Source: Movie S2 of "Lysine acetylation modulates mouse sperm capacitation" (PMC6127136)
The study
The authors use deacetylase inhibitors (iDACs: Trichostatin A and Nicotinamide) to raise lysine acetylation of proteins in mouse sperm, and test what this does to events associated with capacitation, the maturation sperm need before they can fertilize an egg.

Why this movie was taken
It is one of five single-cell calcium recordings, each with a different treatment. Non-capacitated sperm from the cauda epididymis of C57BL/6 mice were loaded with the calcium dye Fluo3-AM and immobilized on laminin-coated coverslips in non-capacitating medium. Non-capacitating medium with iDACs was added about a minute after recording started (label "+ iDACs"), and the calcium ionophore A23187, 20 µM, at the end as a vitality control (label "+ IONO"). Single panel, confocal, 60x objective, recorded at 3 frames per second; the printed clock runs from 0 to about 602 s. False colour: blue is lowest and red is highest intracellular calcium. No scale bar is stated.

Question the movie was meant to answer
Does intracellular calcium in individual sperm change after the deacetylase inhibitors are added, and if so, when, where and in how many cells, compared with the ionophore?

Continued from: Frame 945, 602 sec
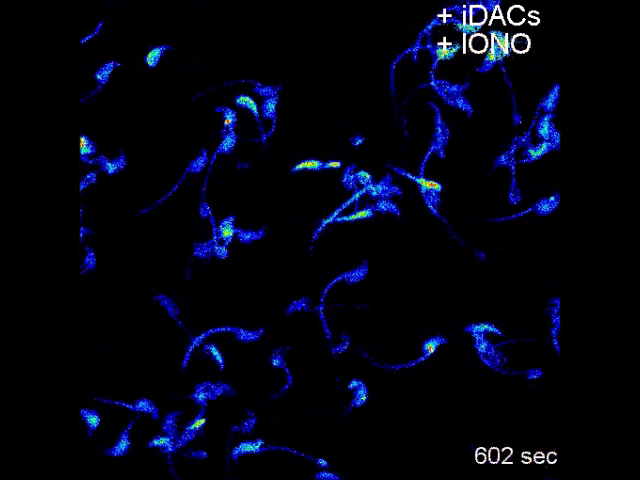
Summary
Mouse sperm keep cytosolic calcium low by balancing entry and store release against extrusion; in other work, capacitation shifts this balance through CatSper. At 0 s, Fluo3 is near the bottom of its scale in most cells, with a few pre-existing foci. After the inhibitors (label at about 55 s) nothing shared happens for nearly two minutes. From about 170 s most heads climb slowly, reaching a little over twice their resting signal by about 320–350 s and holding near that level. The false-colour scale makes this look slight because rest is so dim. One upper central sperm goes much further: it starts near 182 s, climbs mainly between 234 and 265 s, and stays high, probably in head and midpiece, until last followed without a long gap at 544 s; a matching loaded sperm is there from 562 s to the end. The ionophore label appears at about 465 s. From about 540 s total Fluo3 rises again, by about half at 590 s, in heads and along flagella, while the flagella still move.

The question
Yes. Calcium rises in most sperm after the inhibitors, beginning about two minutes later and levelling off four to five minutes after addition (225, 284 and 358 s). About nine in ten followed heads gained more than 30%, and the typical gain was about twofold. In the vehicle recording heads stay close to rest until ionophore; capacitating medium gives a larger rise. Focus is an unlikely cause, since the number of heads in view stays steady and two old bright foci show no sustained rise with them. The rise is seen mainly in heads, with more flagella traceable later; the sampling cannot show where it starts. The ionophore then adds a further step, to a head level like that in the vehicle recording, so the cells were alive and not saturated. This supports an inhibitor effect, but does not show which acetylated protein causes it.

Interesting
1. The lag of about two minutes and slow shared climb suggest a signalling step rather than direct channel opening. The companion recordings with mibefradil or the PKA inhibitor sPKI show no such shared rise, though they hold fewer, dimmer cells. Acetylation raises PKA catalytic activity without cAMP in other work (PMC13684769), so PKA acting on calcium entry is my guess. Repeating the inhibitors in CatSper-null sperm would test it.

2. One responder holds calcium far above the rest for about six minutes yet still bends and shifts. It may be the extreme of the shared response or a cell with a failing membrane. I am sure of the rise, less of its health. A membrane-integrity dye imaged together with calcium would tell.

3. Flagella keep moving more than two minutes after the ionophore label, although other work finds that A23187 raises calcium and stops motility (PMC5024339). The vehicle recording shows the same, so this is not peculiar to treated cells. The calcium rise here starts about 75 s after the label, against about 15 s there; slow delivery is my leading guess. A co-added tracer would time it.

